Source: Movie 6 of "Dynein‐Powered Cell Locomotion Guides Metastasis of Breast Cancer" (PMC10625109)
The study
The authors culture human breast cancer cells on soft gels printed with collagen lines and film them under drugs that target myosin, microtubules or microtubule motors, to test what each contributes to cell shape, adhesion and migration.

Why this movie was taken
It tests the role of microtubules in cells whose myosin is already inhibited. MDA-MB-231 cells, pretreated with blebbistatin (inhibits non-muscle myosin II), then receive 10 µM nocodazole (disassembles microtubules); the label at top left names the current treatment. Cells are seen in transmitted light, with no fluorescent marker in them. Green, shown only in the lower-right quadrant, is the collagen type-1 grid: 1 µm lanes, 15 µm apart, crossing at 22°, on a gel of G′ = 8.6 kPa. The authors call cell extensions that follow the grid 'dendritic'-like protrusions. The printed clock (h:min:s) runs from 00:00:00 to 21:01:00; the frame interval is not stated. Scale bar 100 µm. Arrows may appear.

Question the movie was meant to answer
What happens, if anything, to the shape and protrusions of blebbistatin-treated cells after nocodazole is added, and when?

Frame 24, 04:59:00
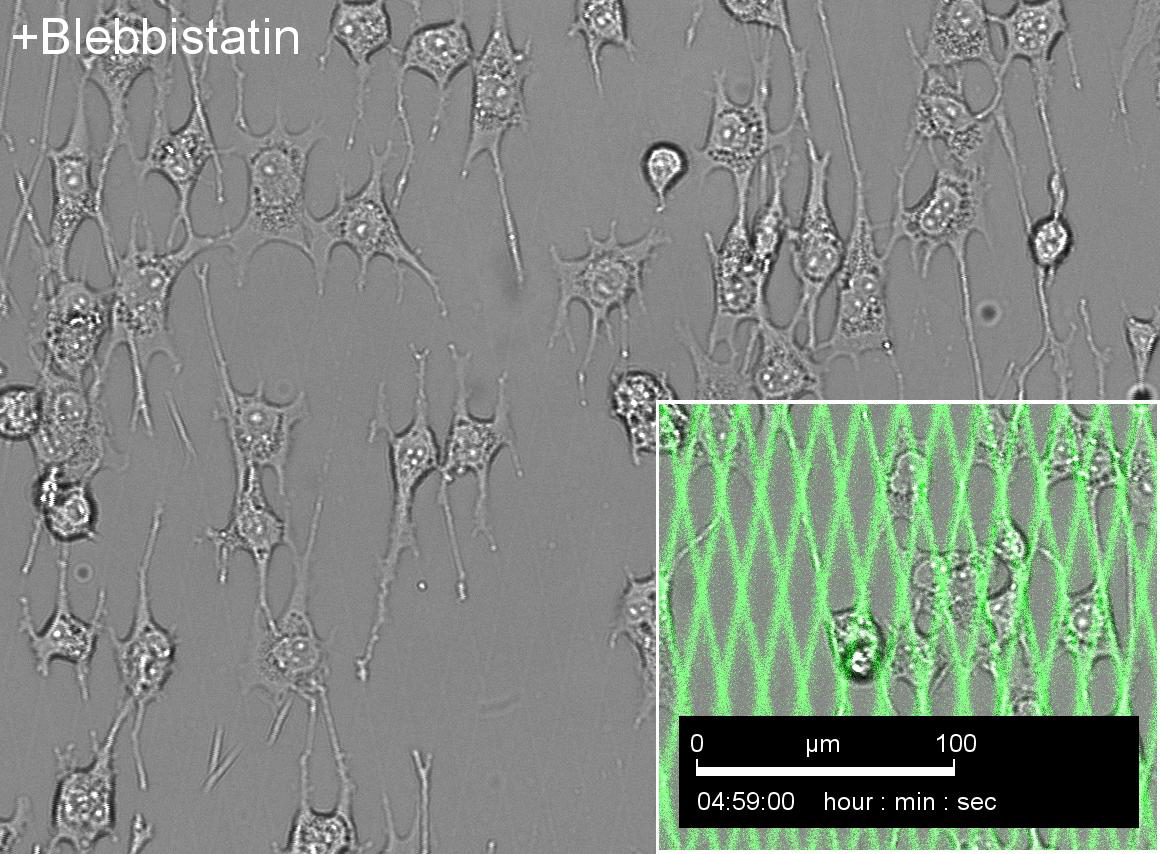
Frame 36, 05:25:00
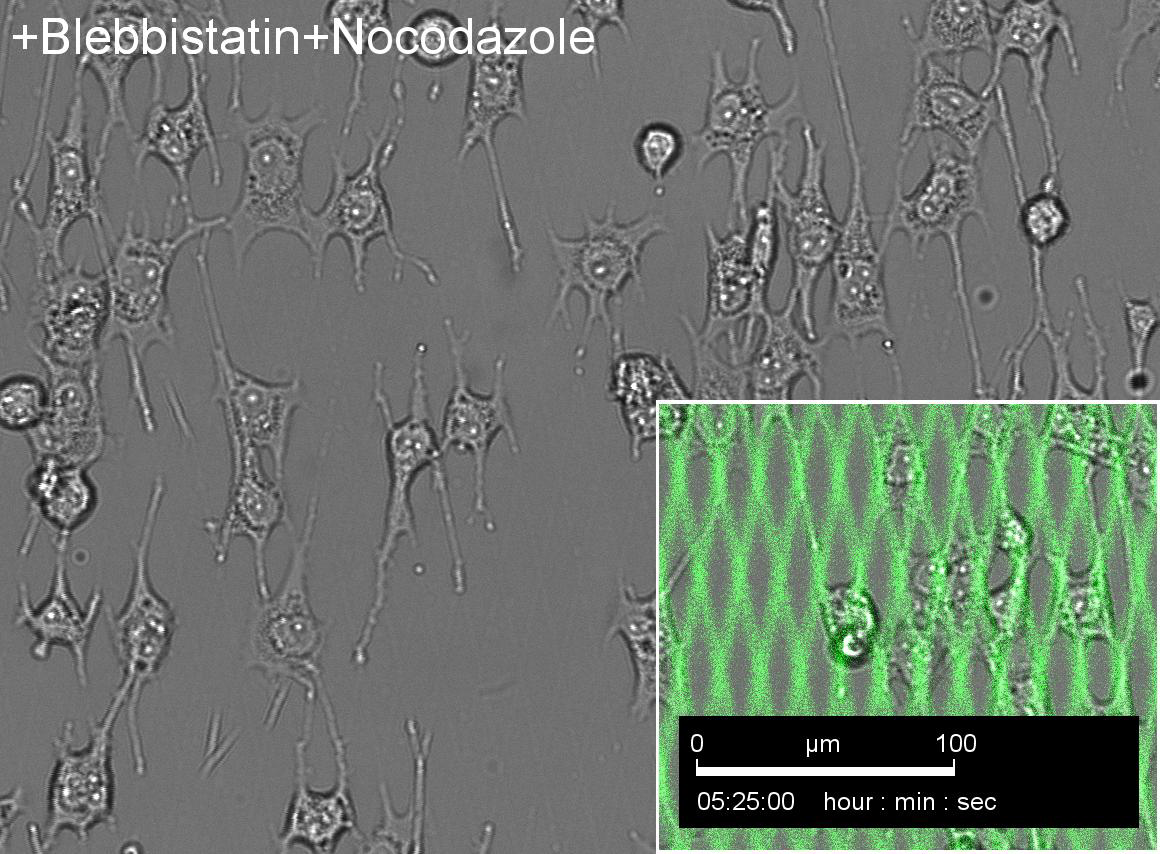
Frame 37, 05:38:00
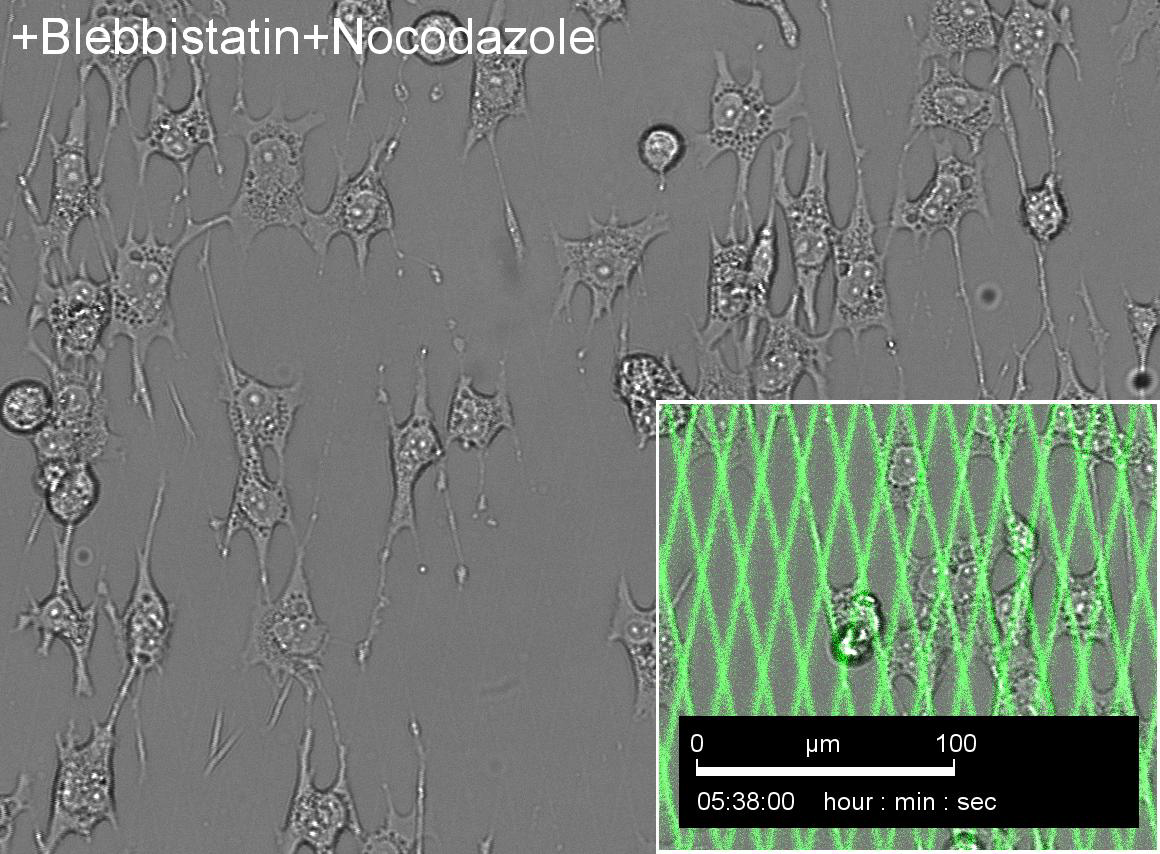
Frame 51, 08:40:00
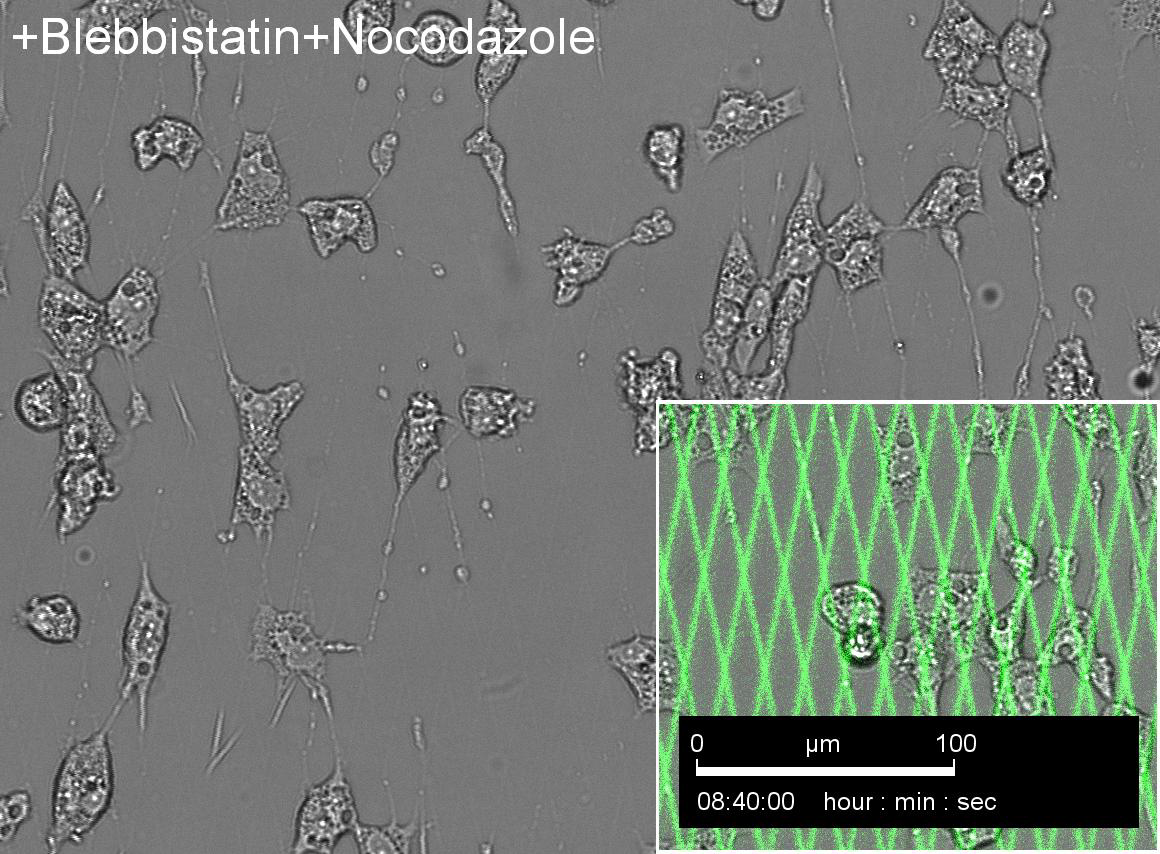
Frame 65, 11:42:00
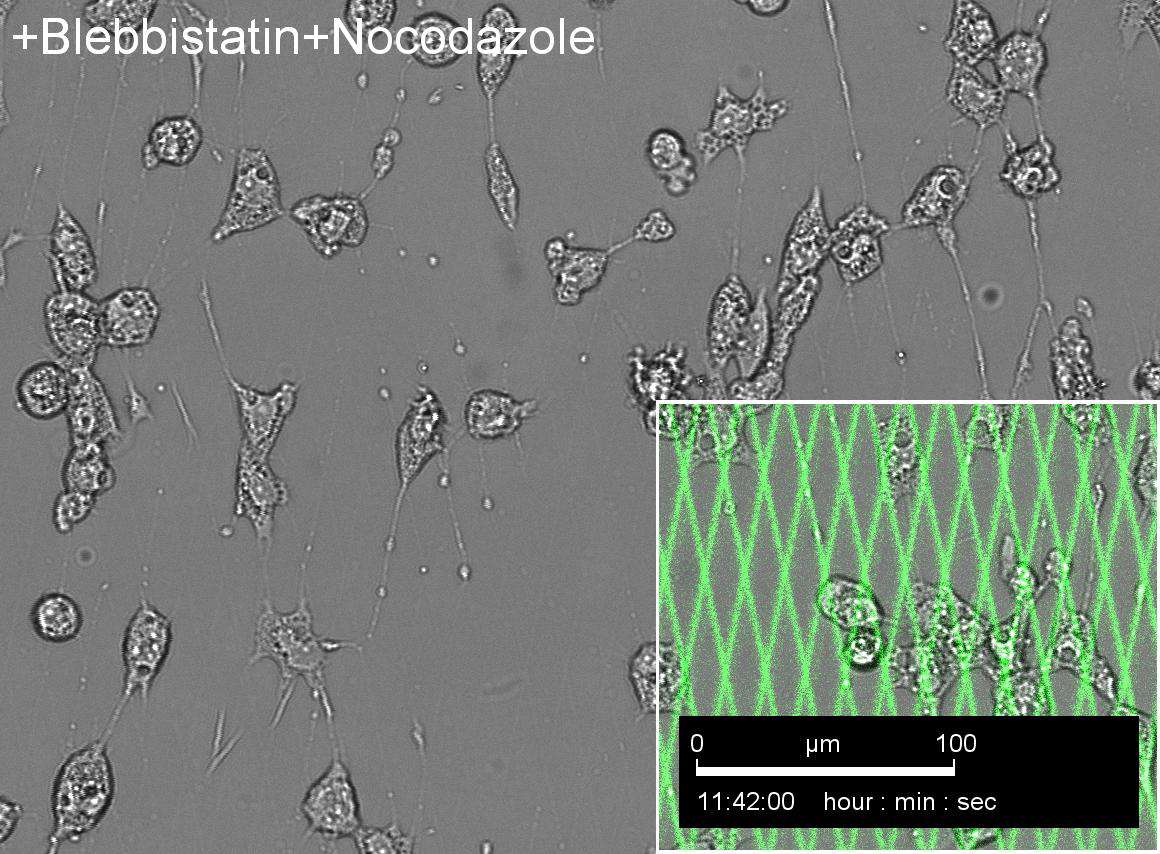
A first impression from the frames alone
Process shafts fail before their tips: thinning and pearling with the distal ends still anchored. Seen: at 05:38 shafts become threads or rows of beads while beads stay where the tips had been, and bodies remain spread. This differs from tip release and reeling in. Inference: once the microtubule core is lost, membrane tension may drain and pearl a weakly supported cytoplasmic tube while collagen adhesions hold. Pearling after cytoskeletal disruption is known in other cells; whether it is the main retraction mode here is a guess.

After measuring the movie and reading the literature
Cell arms thin and bead; some tips hold
When microtubules are dissolved in cancer cells whose myosin is already blocked, many long thin arms empty and bead within about an hour; in 7 of 16 measured arms the far end stayed within 3 micrometres meanwhile, but only 3 of 16 were still that close about three hours later.

Myosin-inhibited MDA-MB-231 cells carry long arms along the collagen grid. Under blebbistatin these extend, swing and shorten. After nocodazole many become threads with beads within one or two 13-minute frames. That part is real: over equal 26-minute spans, shaft signal dropped below 60% in 9 of 16 arms after the drug and 0 of 16 before it, and in 12 of 16 by 06:17. The drug step also brings a repeated still, a field shift and one defocused frame, but focused frames 24 and 37 differ in the same way.

The stronger part of the claim, that tips stay anchored while shafts fail, narrows when counted. Both conditions were met in 7 of 16 arms by 06:17, with one near miss. By 08:40 only 3 of 16 tips were within 3 um of their starting place; others had crept 4-9 um or shortened outright. Two tips had already moved back 4-6 um before their shafts emptied. Bead tracking agrees: some beads stay within about 1 um for hours, while others move 2-6 um. Shaft-first failure therefore occurs, but it is one of several outcomes and is not shown to be the main one. The arms were chosen by me, unblinded, in one movie, and the tip measure scatters by 1-3 um.

The best account is that the microtubule core fills and supports the arm; once it is gone, cytoplasm drains into the body and local swellings while some adhesions hold for a time. This is inference. Tubulin, membrane tension and adhesions were not imaged, there is no vehicle addition, and the frame interval cannot order events inside 13 minutes. Irregular spacing and beads at former kinks or forks fit collection at nodes at least as well as a pearling wavelength. Later shrinkage may include toxicity.

No second nocodazole movie exists. With dynarrestin, arms shorten and bodies round with little beading, and the paper's Fig. 2a labels those protrusions as detaching. This is suggestive, but the gel and frame rate differ and I did not measure both alike. Blob counts cannot separate the treatments across movies.

The core result is already in print. The source states 'complete or partial disintegration into multiple bead-like fragments', and Fig. S4a marks these same beads with arrows. The nearest other paper I opened reports pearling of axons under 10 uM nocodazole as expected. What remains is a modest, partial refinement: some tips outlast their shafts for about an hour.

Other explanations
1. Mixed failure with tip release or shortening in many processes: about 50%, compatible with the best account. At least 6 of 16 fit it early (top1, LLup, Ldn, midup, LLdn, UC2), and most tips creep later.
2. Ordinary retraction fibres or migrasome-like beads left as bodies withdraw: about 25% as contributor. UCbot and top-side arms have bodies or cones withdrawing; but many bodies are still spread at 05:38.
3. Shear or medium exchange at drug addition: about 15%. Shift, refocus and drug coincide; no vehicle control.
4. Toxicity or apoptosis: about 10% early, more likely late. The paper's caspase assay as found concerns blebbistatin, not nocodazole.
5. Refocus revealing old deposits: under 5%.
Dynarrestin comparison: in Movie 5 arms shorten and bodies round in about 15-20 min with little beading, and Fig. 2a labels protrusions as detaching. It is on a stiffer gel and at a different frame rate, and was not measured the same way.

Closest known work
PMC10625109 (source; passages, Fig. 2 and S4a opened): same movie; bead-like fragmentation already reported and pictured. Left over: order and count.
PMC7190353 (opened in passages; nearest other paper): 10 uM nocodazole gives pronounced beading (pearling instability) in some axons, citing Datar et al. 2019, which my search did not return. Same drug, dose and kind of event; differs in being neurons without myosin block or collagen grid. What is left as new is only the partial tip holding.
PMC5660205 (opened in passages; abstract): axon diameter falls when microtubules are disrupted; no beading passage found.
PMC10897427 (opened in passages): fly-wing microtubule protrusions thin and disassemble; no beading passage found.
PMC11706780 (abstract only): resting axon pearls governed by membrane mechanics.
PMC4490561 (abstract only): apoptotic beads-on-a-string.
PMC9023195 (abstract only): migrasomes on retraction fibres.

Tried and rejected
Rejected: tips anchored through frame 51 as a general rule (3 of 16); shaft-first failure as the main mode (7 of 16). Rejected as causes: repeated frames, shift and refocus. My first 'stay within 0.5-1.6 um' summary used only the best-held points and frame 40 as origin; it is withdrawn. Cross-movie blob counts are not comparable; blebbistatin-only Movies 3 and 4 gave densities of about 5-10 per 1e4 um2, as high as nocodazole frames, so counts do not show specificity. One shaft line missed its target. Bead wavelength was not fitted: near the resolution limit and too few beads.

